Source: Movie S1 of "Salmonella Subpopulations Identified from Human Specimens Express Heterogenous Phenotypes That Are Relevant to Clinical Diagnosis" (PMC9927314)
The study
The authors picked several colonies from single patient specimens, typed them by agglutination with antisera against O (lipopolysaccharide) and H (flagellar) antigens, and compared the isolates by growth, motility and biochemical tests, antibiotic susceptibility and whole-genome sequencing.

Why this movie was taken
It goes with a supplementary figure on live broth cultures of isolates from one stool specimen, M378. The caption does not name the isolate; from the file order it is probably M378-3 (serotype 6,7:a:e,n,x), but this is not certain. Cells were grown overnight at 35°C in brain heart infusion broth; 5 μL was placed on a coverslip, inverted onto a two-ring etched slide and sealed with petrolatum wax. Single panel, phase contrast at ×1,000, no fluorescent marker; bacteria appear dark on grey. "ApowerREC" at top right is a watermark, probably from screen-recording software. No clock or scale bar is shown; frame interval is not stated.

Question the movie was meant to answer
How, if at all, do the bacteria in this culture move, and how are they arranged relative to one another?

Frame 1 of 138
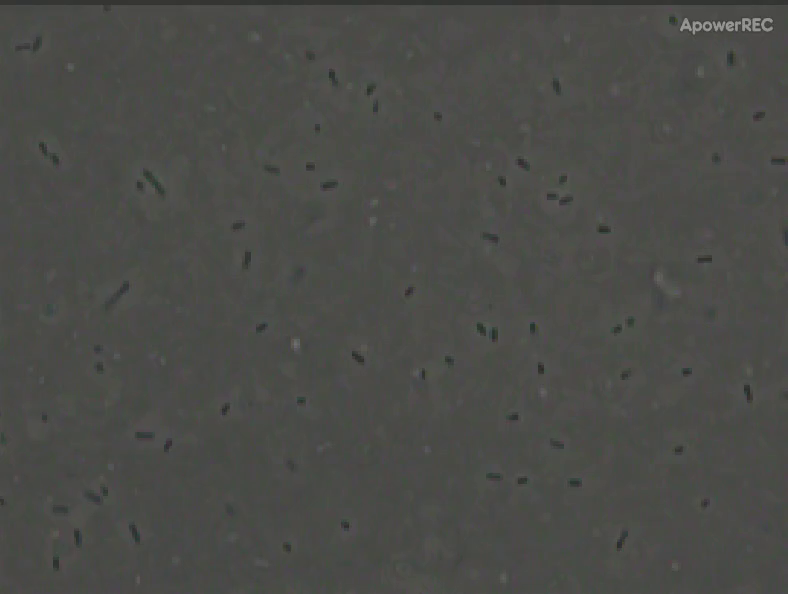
The system is a population of *Salmonella*, Gram-negative rods that normally swim with several flagella spread over the cell body. In well-studied strains, proton-driven motors turning counterclockwise bundle the filaments and push the cell in a run, while a switch to clockwise rotation loosens the bundle and the cell tumbles into a new direction. The filament is built of flagellin, the H antigen; the O antigen is the outer sugar chain of lipopolysaccharide, which helps keep smooth cells apart, whereas rough cells lacking it often clump. Watching live broth therefore probes both whether the flagella work and whether the cell surfaces stick together.

At this moment the cells are dispersed, mostly as single short rods pointing in all directions, with no large aggregates or long chains. A few lie end to end or side by side, and could be recently divided sisters or chance neighbours. Two or three are clearly longer, probably cells that have elongated without separating. The mostly short rods would fit an overnight culture that has slowed its growth. Fainter cells probably lie at other depths in the drop, so the population seems suspended in liquid. One still cannot separate swimming from Brownian jiggling or drift; the following frames must show that.

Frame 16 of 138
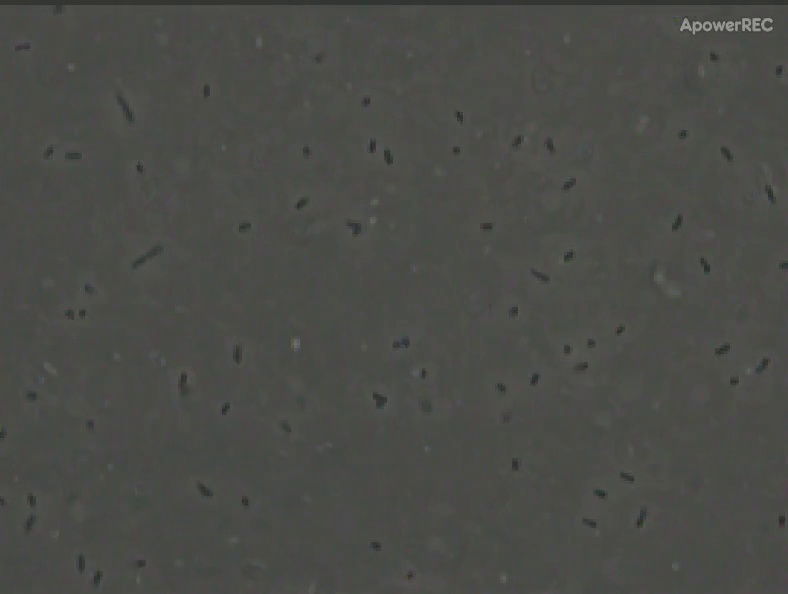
Most of these cells are swimming. Between frames 1 and 16 a typical rod travels nearly three short-cell lengths along an almost straight path, and the fastest cover about six. About six in ten of the cells I can follow move more than two lengths. They travel with the long axis close to the path, as a body pushed from behind by a flagellar bundle would, and neighbours head in unrelated directions, so no shared current carries them. Brownian motion would not keep a heading this long. Because *Salmonella* swims in liquid with flagella, the motors are probably turning, although phase contrast does not show the filaments.

The two longest cells also advance roughly along their own axes, by about two of their lengths and a little over one, so they lag the short rods when distance is counted in body lengths. About one cell in eight hardly moves. One of these, beside the pale debris, swings from level to steep while its position stays put, probably tethered to the glass.

The cells do not cling together. One member of a loose trio swims off about five lengths while another stays, and two rods arriving from different directions meet in a V.

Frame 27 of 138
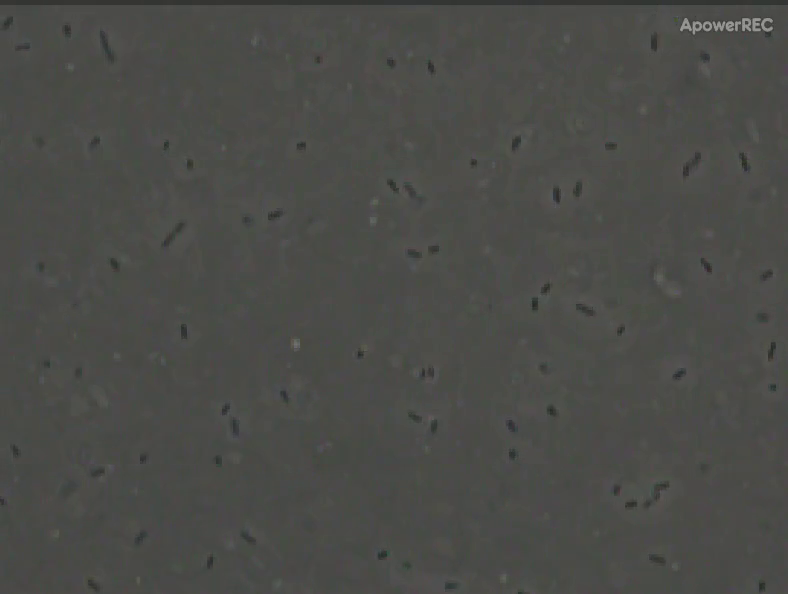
The population keeps swimming, and its encounters are now plainly traffic. The two rods that met in a V pass each other: each carries on for four or five short-cell lengths, close to the heading it arrived on, without stopping. A contact that does not even slow the partners fits surfaces with little stickiness, as smooth O-antigen-bearing cells would have, although it does not prove that O antigen is present. Over this interval a typical rod again covers two to three lengths on a nearly straight path, and neighbours still head in unrelated directions.

The longest cell keeps going along its own axis toward the field edge, almost two of its own lengths, and the other long cell advances about one. Rods that fade or sharpen are probably swimming up or down through the thin plane of focus.

One pair behaves differently. Two rods near the upper centre have been close since the first frame and travel together while the angle between them flexes, so they may be sisters not fully separated. At upper right two swimmers meet on crossing courses, and several rods come together in a loose zigzag at lower right; both are too new to call clumping. The rod beside the debris holds its place.

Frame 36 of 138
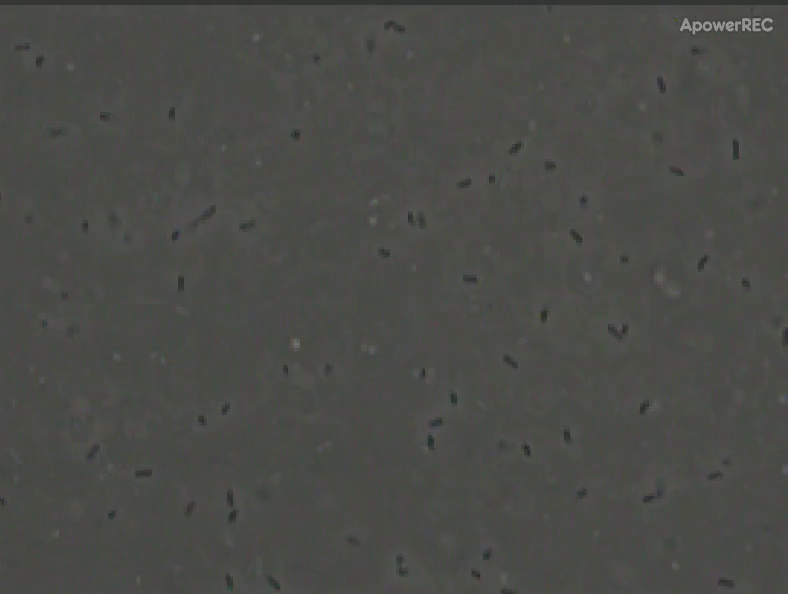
The cells go on swimming past one another, so groupings form and dissolve as courses cross. Near the centre two rods approach head-on, slide side by side and continue in opposite directions, one for more than three short-cell lengths and the other for nearly five. No current could carry two touching cells opposite ways, so this exchange is strong evidence for self-propulsion.

Both earlier groupings are gone. The zigzag breaks up as its members leave, one heading left and another right, and the crossing rods at upper right have moved on. Just below centre a rod that had swum up beside a stationary cell leaves it by two to three lengths; the stationary cell stays, probably held on the glass. Its grip is on the surface and not on its neighbour.

Right of centre, another swimmer covers about three lengths and runs up against a second stationary cell, making a V too new to judge. The flexing pair near the centre keeps travelling together, which still favours sisters not fully separated, though weak adhesion would look the same. The longest cell swims out of the field along its own axis.

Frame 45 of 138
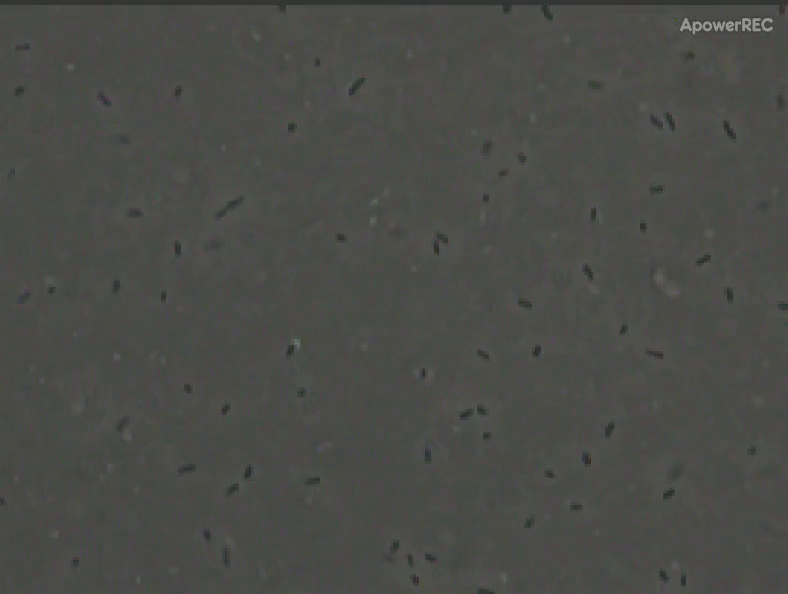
Swimming cells keep breaking off the contacts they make. Right of centre, the rod that met a stationary cell in a V works round it through an L and swims on to the right, leaving the other where it was; the stationary cell was an obstacle and not a sticky partner. In the lower centre one rod covers between two and three short-cell lengths and comes nearly tip to tip with another travelling the same way, but no cluster grows.

Neighbours still disagree about direction. Several rods around the centre head downward while one close beside them heads up and another goes left, which a common flow would not do. A long rod near the top swims down more than three short-cell lengths and sharpens, probably rising or sinking into focus. A typical cell covers about two lengths in this interval.

The flexing pair near the centre is still together and folds almost side by side, so a link at one end, as between sisters not fully separated, remains plausible. The rod beside the debris changes its tilt without travelling or spinning steadily, as a tethered cell with an idle or weak motor would. It is an exception in a population whose motors mostly seem to work.

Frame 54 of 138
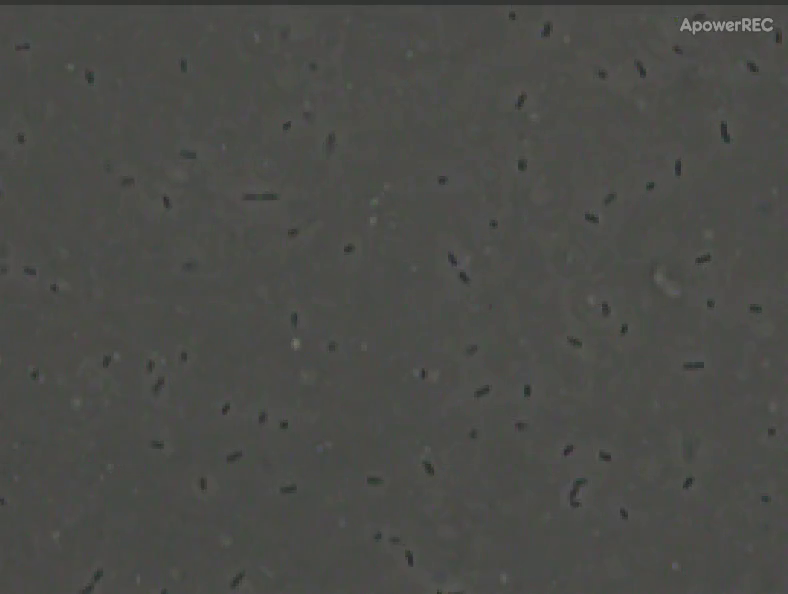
The cells continue to swim on smooth, gently curving courses, with neighbours going different ways. A typical rod covers about two short-cell lengths in this interval and a fast one about five. The long rod at left travels nearly one of its own lengths as it levels out, and its path stays close to its axis, so it too appears to be pushed along and not merely carried.

Most contacts are again passing encounters. The side-by-side pair at upper right parts as one rod swims down by about three lengths while the other stays near or moves up. The flexing pair near the centre is different: it moves almost three lengths as a unit while opening from an L to nearly end to end, with a narrow gap appearing by the end. It has now kept company since the start, much longer than any chance meeting here, which strengthens the case for a real link, perhaps between sisters.

At lower right three rods form a compact, curved group. At least two of them swam in from different sides, and the third was already nearly stationary there, so this is a meeting of independent cells. Whether they stick cannot yet be told.

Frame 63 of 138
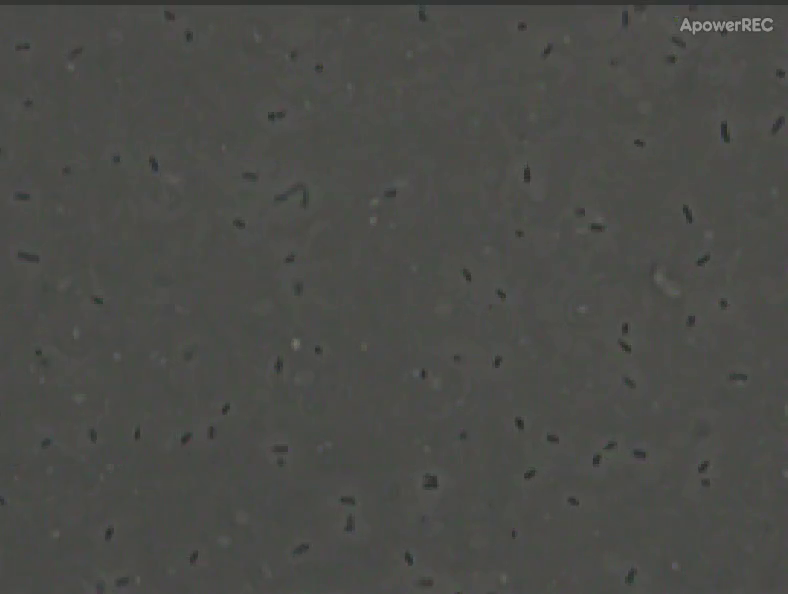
The population swims on, and the two groupings that most suggested adhesion come apart. The flexing pair near the centre, which had travelled together for about fourteen short-cell lengths, separates after about frame 57: one cell pulls ahead by about three lengths while its partner lags, and both keep moving. Sisters finally releasing would look like this, and so would two swimmers that had been paired by weak adhesion or by the flow each creates. At lower right the curved trio opens too. Two members move off upward, their stationary companion stays, and a fourth rod swims more than four lengths up into the same area.

Below the debris, one swimmer runs up to a cell that holds its place, probably on the glass, and slips round its far side without being caught. Surfaces that slide past each other like this are not strongly sticky.

The long rod at left appears hooked only because a second rod, swimming steadily down from the top of the field, has reached its tip. In the lower centre a rod covers about four lengths and draws alongside a slow neighbour, making a new side-by-side pair. About six in ten cells travel more than two lengths in this interval.

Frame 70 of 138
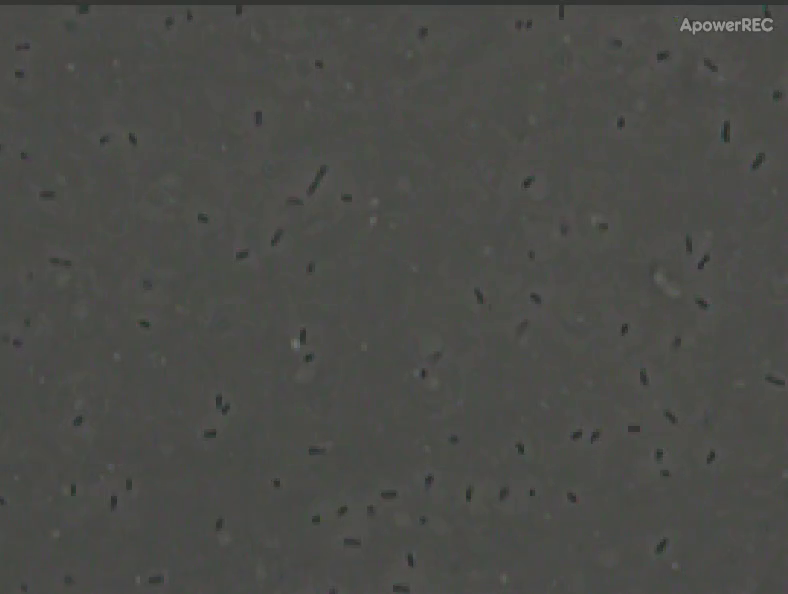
Cells that had just met now swim apart, each on its own way, so contact still does not hold them. In the lower centre one of the side-by-side pair continues in the direction of arrival by about two short-cell lengths and leaves the slow one behind. Below the debris, a rod that had slipped round the stationary cell moves off by two to three lengths, while the stationary cell keeps its place, probably attached to the glass.

The hooked shape at left resolves in the same way. The rod that had reached the long rod's tip swims straight on below it by about three lengths, on the course it has kept since entering at the top. The long rod stays straight, swings to a steeper angle and advances almost one of its own lengths, so it was never bent. Another short rod comes up to its end.

Cells around the long rod travel in differing directions with their axes near their paths, which fits individual swimming and not diffusion or a shared flow. About one frame in six repeats the previous image, so small jumps from frame to frame are not bursts of speed.

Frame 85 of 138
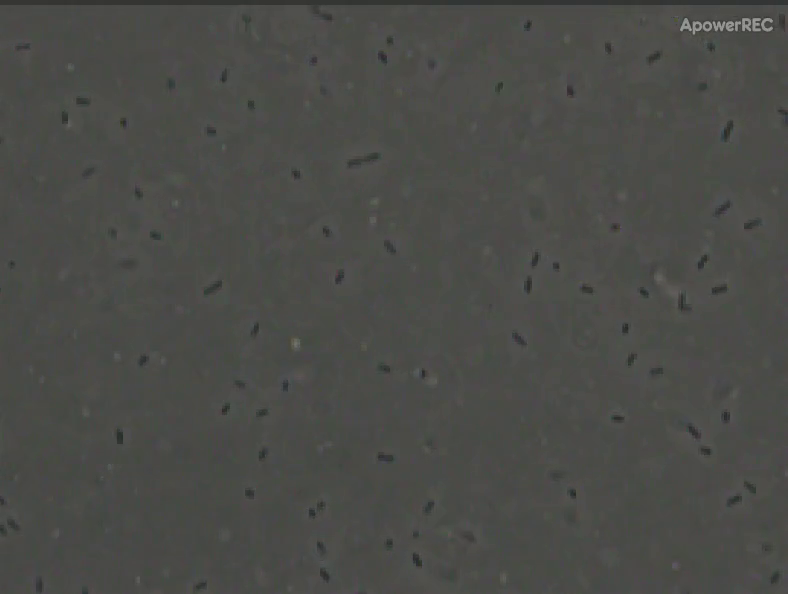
This longer interval shows how far the cells swim: a typical rod covers more than three short-cell lengths and the fastest about eight, on nearly straight tracks. The rod going down past the debris travels along its own axis for about four lengths, on a course it has held since it entered at the top edge. Nearby, another rod goes left about four lengths and a third climbs more than five. Such crossing courses rule out a common flow and are what independent swimmers produce.

Contacts are brief. Right of centre, a longer rod swims up to a very short one, lies in line with it for a few frames and parts from it, while a third comes up from below. At lower right two rods cross on different headings, and close by two others that arrived separately are coming end to end, too recently to judge. Two rods near the debris hold their places, probably on the glass.

The long rod moves a little more than its own length, and its path lies along its axis as it turns toward level, so it also swims, though more slowly. It shows a faint notch midway, suggesting two sisters still joined or a late septum, though one compressed frame cannot confirm this.

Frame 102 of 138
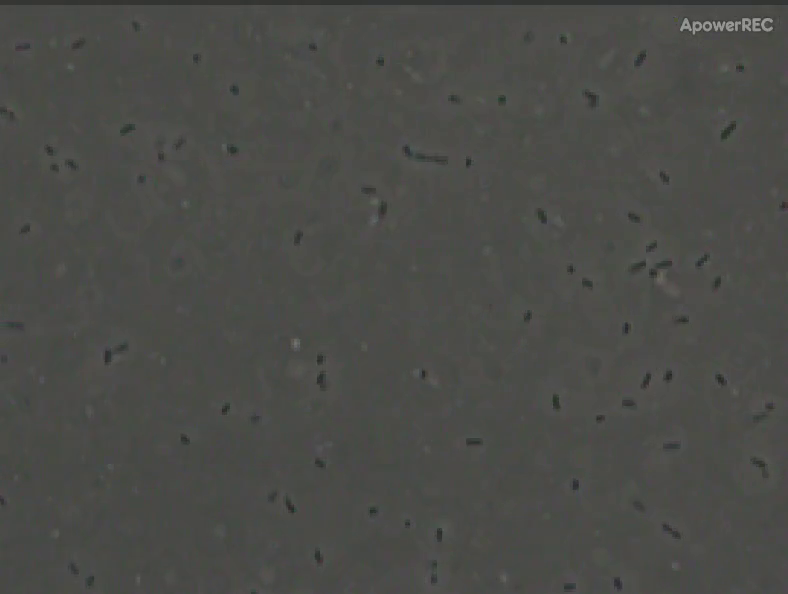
Around the debris the cells swim through one another's paths in every direction. The rod leaving the L-shaped pair descends about six short-cell lengths on its long straight course, passing another that climbs more than four. Two rods cross the same area down and to the left, nearly parallel, each by about seven lengths, while a neighbour swims up and right past them by more than five. Flow differing with depth would not also line up each cell's axis with its own path, so swimming explains this much better. The new group beside the debris was therefore assembled mostly by swimmers arriving together. Two neighbours that hold their places are probably attached to the glass.

An end-to-end pair at lower right now travels as a unit while its angle flexes. Its members swam in from different sides and met around frames 84 to 88, so they are not sisters that failed to separate; weak adhesion, or the flow that two close swimmers create, is more likely.

The long rod goes on to the right by nearly two of its own lengths, turning as one body with a clearer midline break, which supports two joined sisters. Its new hook is a short rod that has met its end.

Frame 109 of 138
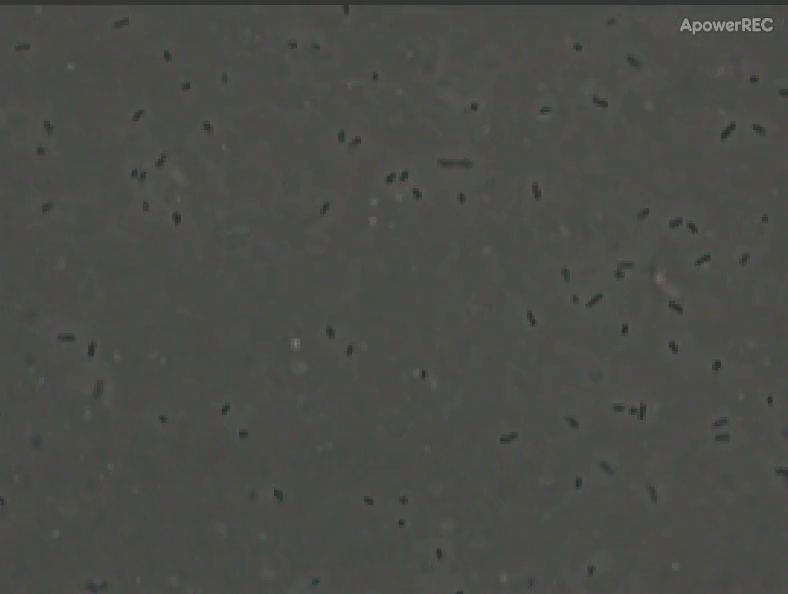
Swimming again pulls the groups apart. The rods beside the debris line up briefly end to end and then disperse: one swims away down and left by about four short-cell lengths, others go up or stay, and only a small close pair remains. The short rod that made the long rod's latest hook swims off by two to three lengths, confirming a chance contact, and the long rod continues as one straight unit with its faint midline notch.

The flexing pair at lower right bends into an L, partly straightens and reaches the field edge still together. Since its two cells were seen to arrive separately, this is the best case here of weak adhesion or of two swimmers held together by their own flow.

Three rods meet below the debris as one swims down to two others, too recently to call clumping. To their right, two rods lie side by side at the end of the interval, but they came from opposite sides, one travelling right by three to four lengths and the other left by two to three. They are passing, not settling. A typical cell covers nearly two lengths in this short interval, with its axis near its path. A few rods hold their places, probably on the glass.

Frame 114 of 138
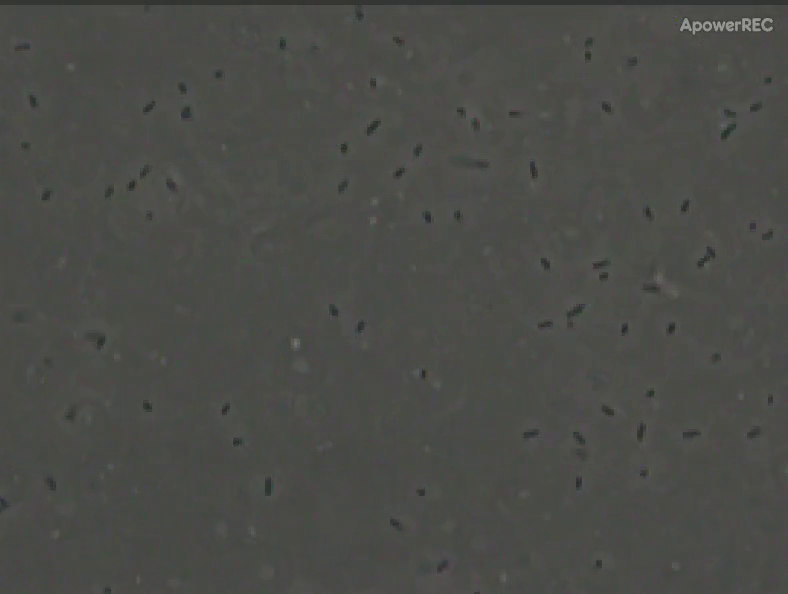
Swimmers that met moments ago are already leaving one another. The two rods lying side by side at lower right slide past end to end and part, each keeping the direction it came from and covering about two short-cell lengths, one to the right and one to the left. The trio below the debris loosens as one rod heads up and away and the upright one swims on downward. Neither was clumping.

Right of the debris, a rod that has swum straight down from the top of the field runs into the tethered cell there and lies almost in line with it. Left of the debris, the small close pair moves off side by side, on parallel courses, by about one length. Weak adhesion, recent division or two cells simply swimming together would all look like this.

Left of centre two rods rise together keeping their spacing. Others above them go down, and another nearby goes up, so direction is set cell by cell and not by the liquid. The long rod loses focus along one half, probably tilting in depth, which hides its midline notch. Several cells still hold their places.

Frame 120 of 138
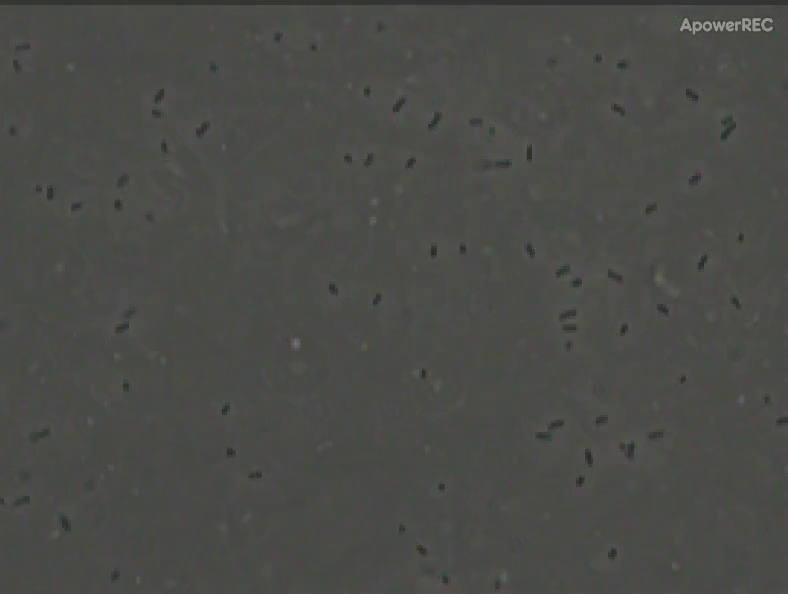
The culture keeps demonstrating that contact barely interrupts swimming. The rod that ran into the tethered cell right of the debris slips free and carries on down the same line for between three and four short-cell lengths, while the tethered cell barely shifts. At lower right two rods meet head-on, one swimming down and the other up. While they overlap, the upright one seems to lengthen, then to hook and form a V, but this is two cells in contact and not one bending.

Below the small pair, two rods have just come side by side. They arrived from opposite directions, so they are more likely passing than pairing. The small pair left of the debris does stay together, moving left two to three lengths on nearly parallel courses and sliding out of register, which fits weak attachment or two neighbours swimming the same way.

Near the centre, two rods go down by a little over two lengths with their spacing almost unchanged, while two to their left go up by similar amounts. The long rod's midline break reappears, supporting joined sisters, and it keeps advancing along its axis.

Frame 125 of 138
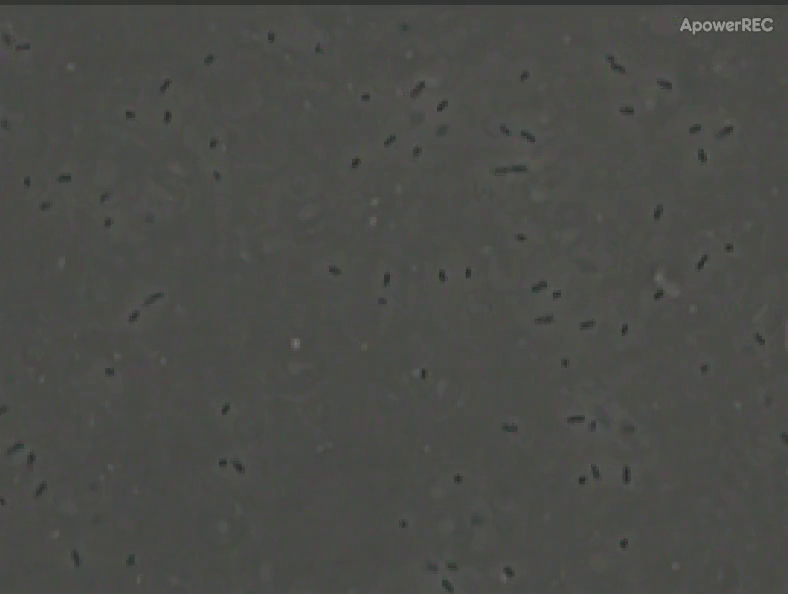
The passing encounters finish as expected for swimmers on opposite courses. The two rods that lay side by side below the small pair separate, one continuing right and the other left by about one and a half short-cell lengths each. At lower right the V comes apart: one rod swims away up and left by two to three lengths and its upright partner continues downward, straight. That confirms two cells meeting head-on and not one cell folding.

The small pair left of the debris goes on down and left by about two lengths and remains close, but with a visible gap. A septal link therefore looks less likely than weak attachment or two cells swimming side by side. The long rod turns as one unit and comes back into focus along both halves with its midline notch, favouring joined sisters.

Near the centre two rods keep swimming down together while the two beside them keep going up. A rod near the debris fades as it moves left, probably leaving the plane of focus. A few cells hold their places, including the tethered rod by the debris. Most others move along their own axes.

